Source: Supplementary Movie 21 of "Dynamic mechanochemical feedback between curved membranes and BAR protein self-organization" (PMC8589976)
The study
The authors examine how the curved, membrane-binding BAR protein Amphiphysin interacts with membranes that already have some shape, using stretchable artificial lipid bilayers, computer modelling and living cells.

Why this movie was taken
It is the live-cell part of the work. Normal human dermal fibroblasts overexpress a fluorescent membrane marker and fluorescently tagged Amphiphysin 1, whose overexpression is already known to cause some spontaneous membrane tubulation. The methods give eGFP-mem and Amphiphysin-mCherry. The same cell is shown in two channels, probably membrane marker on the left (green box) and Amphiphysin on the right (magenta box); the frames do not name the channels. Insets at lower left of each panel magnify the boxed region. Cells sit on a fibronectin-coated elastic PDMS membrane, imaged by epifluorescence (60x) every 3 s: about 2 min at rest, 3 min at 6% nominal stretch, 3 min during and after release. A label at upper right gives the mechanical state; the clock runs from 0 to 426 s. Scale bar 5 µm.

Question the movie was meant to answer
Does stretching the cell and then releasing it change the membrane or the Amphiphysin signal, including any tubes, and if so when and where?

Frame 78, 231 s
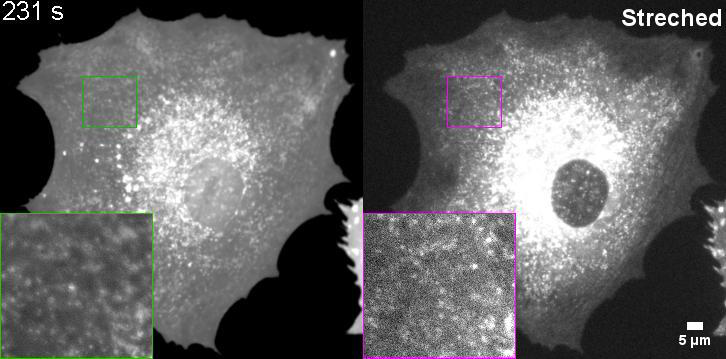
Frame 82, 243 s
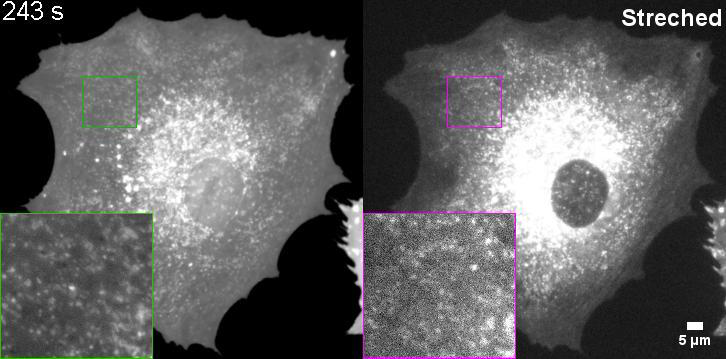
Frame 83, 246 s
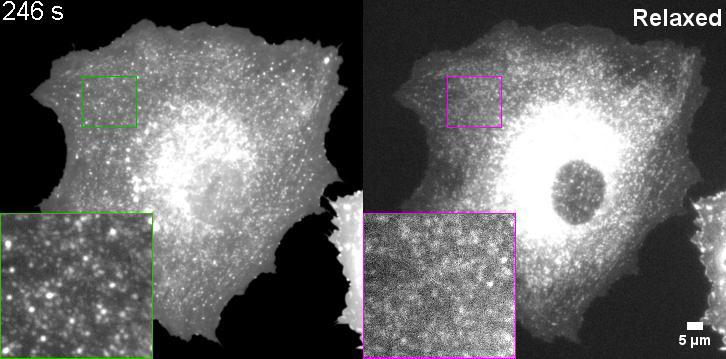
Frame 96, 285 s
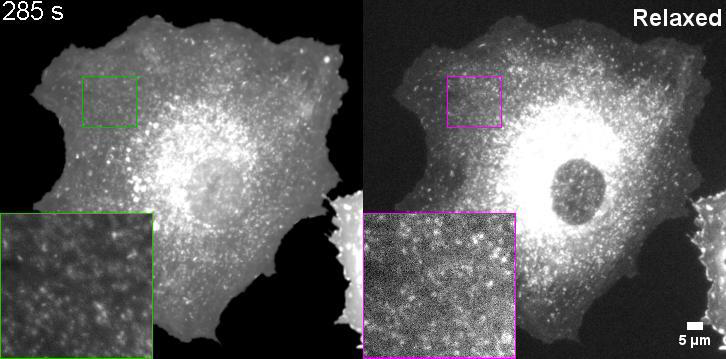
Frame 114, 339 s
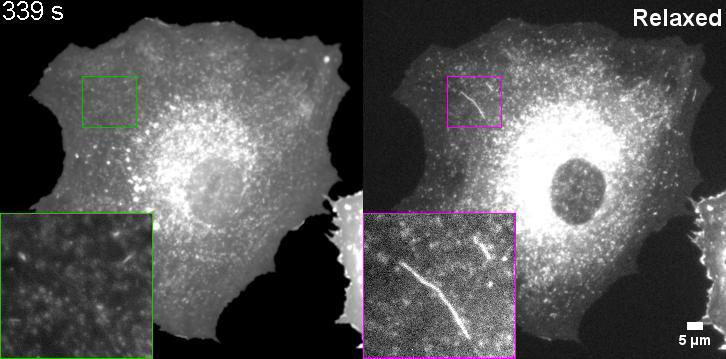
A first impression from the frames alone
Amphiphysin stays on reservoir sites while their membrane is withdrawn. Seen: the spots lose about half their excess membrane signal by 285 s, while Amphiphysin at the same sites is about as strong as at release. Coat per unit of membrane signal therefore rises. Known: N-BAR proteins bind and stabilise curved membrane. Inference: the coat may trap a shrinking remnant and raise its curvature, making a reservoir into a tube precursor. The two channels focus differently, so part of the divergence may be optical.

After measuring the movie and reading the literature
Amphiphysin fades more slowly than shrinking membrane folds
In the one skin cell filmed, membrane folds made by releasing a stretch shrank within about half a minute, and the curvature-binding protein Amphiphysin faded from them more slowly on average, but folds with more of it did not shrink detectably more slowly and its early steadiness was largely a focus effect.

The tests that would settle cause (soluble mCherry, a non-binding mutant, z-stacks, more cells) cannot be run here. What follows is one cell and one release.

Between two consecutive frames the released fibroblast's surplus surface appears as hundreds of small folds. The first reader saw their membrane fade while Amphiphysin stayed, and proposed that the coat traps a shrinking remnant that becomes a tube.

The observation is partly right. At 288 folds, mean membrane excess fell to 0.38 of its start by 285 s after bleaching correction. Some blur contributes, since static puncta in the channel lost 16%, but most is real loss. Amphiphysin stayed level for about 15 s, then fell to 0.80. The level start is largely optical: nuclear speckles in the same channel sharpened by 26% over 12 s and then blurred, and the folds' signal moved with them (r=0.84 early). Corrected, Amphiphysin declines from the start, to 0.90 at 12 s and 0.74 at 39 s, still slower than membrane, and the ratio rises about 1.9-fold (95% CI 1.66-2.24). The correction is approximate. Before it, 69% of 187 Amphiphysin-positive folds kept more Amphiphysin than membrane; about three in ten did not.

Trapping is not supported. Among 171 folds of roughly matched brightness, Amphiphysin-rich ones kept 34% of their membrane at 39 s against 29%, and 22% in both groups at 81 s; a small effect is not excluded, and at 12 s the regression leans slightly the other way. The one tube I traced, in the box, began where Amphiphysin excess had been absent until frame 96, about 1.6 um from the nearest counted fold, although by frame 99 part of it lay 1.9 px from one, and the paper places tubes close to reservoirs. In favour of the precursor idea, 41 of 288 folds later touched by elongated objects carried more Amphiphysin just before, and slightly more surviving membrane. The detector favours bright puncta, and membrane survival fails to predict in stricter sets of 21 and 14.

A simpler account, inferred rather than shown, is resorption at the published rate (half-life about 17 s) with Amphiphysin following late, over Amphiphysin puncta that were there before stretch. Delayed maxima at such folds were published for actin, ezrin and IRSp53. What is left is an Amphiphysin case.

Fig. 4 of the source paper shows this cell's reservoirs and tubes forming and resorbing; the passages read plot no Amphiphysin time course at reservoirs. No other cell movie exists to test repetition.

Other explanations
(a) Focus and optics alone, about 20%. For: nuclear contrast tracks the site signal and removes the plateau; membrane sharpness falls too. Against: the ratio rise survives correction, and membrane changes are uncorrelated with nuclear contrast (r=0.05). The nucleus lies at another height, so the correction is approximate.
(b) Selection bias, minor. Sites were membrane maxima, so membrane falls partly by regression. Against: selecting 265 Amphiphysin peaks instead, membrane falls 18.6 to 6.4 and Amphiphysin 23.0 to 12.9 by frame 96; the ratio still rises about 1.6-fold raw.
(c) Unrelated Amphiphysin puncta overlapping folds, probably part of it. For: pre-stretch signal at the sites; pre-stretch puncta themselves lose about 30% in 13 frames. Unclear: 88 Amphiphysin peaks over 4 px from the counted folds fade alike (22.0 to 11.9, against 23.6 to 14.1 at 131 coincident peaks), but they carry membrane excess 12 falling to 4.6, so they may be uncounted folds and are not a clean control.
(d) Amphiphysin traps or narrows a remnant that becomes a tube, about 10-15%. For: 41 of 288 sites later touched by elongated objects had more Amphiphysin at 267-285 s (AUC 0.73, p<0.001), more membrane then (0.64), and slightly better membrane survival (0.60, p=0.047); 38 of 41 filtered tracks lay within 2 px of a fold against 70% in a shuffled null. Against: for stricter tube sets (21 and 14 sites) membrane survival does not predict (AUC 0.56, 0.45), Amphiphysin at release does not (0.52-0.56), and the detector takes chains of puncta and favours bright ones.

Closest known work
Nearest: PMC10569792 (opened, passages; eLife 2023). Stretch-release folds in NHDF decay at 0.04 per s (half-life about 17 s); actin and ezrin in NHDF and IRSp53 in MEFs reach their maximum later than membrane at the same folds. Same: two-channel lag at resorbing folds. Differs: not Amphiphysin (my keyword search returned no mention); I saw no protein-per-membrane ratio. It also says refocusing after compression takes 5-10 s. Left as new: an N-BAR protein case, in one cell, with the per-fold test that richer folds do not resorb more slowly.
PMC4490354 (opened, passages): reservoirs in MEFs resorb within about 2 min by an active, actin- and ATP-dependent process; no Amphiphysin seen there.
PMC9091223 (opened, passages): endophilin N-BAR dissociates more slowly from more curved vesicles; in vitro.
PMC6925243 (search abstract only, not opened): FBP17 at caveolae in mechanoadaptation.

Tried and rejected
- A shape-based tube detector found about 15 elongated objects per frame even before stretch and picked up box lines and chains of puncta; filtered output is weak evidence only.
- Insets were viewed, not measured, being separately scaled.
- 'Random' sites chosen away from folds give negative excess after release (membrane -2.1, Amphiphysin -1.0 at frame 83), so are not a neutral baseline; pre-stretch values were used, with approximate registration.
- Saturation (0 Amphiphysin sites at frame 83), lateral drift (under 0.6 px) and bleed-through do not explain the result.
- Withdrawn from my first draft: that puncta away from folds are a clean control; that static puncta fell only by bleaching; that Amphiphysin leaves 'two to three times' more slowly, which rested on fits without focus correction; that published proteins leave later, when only later maxima are shown.

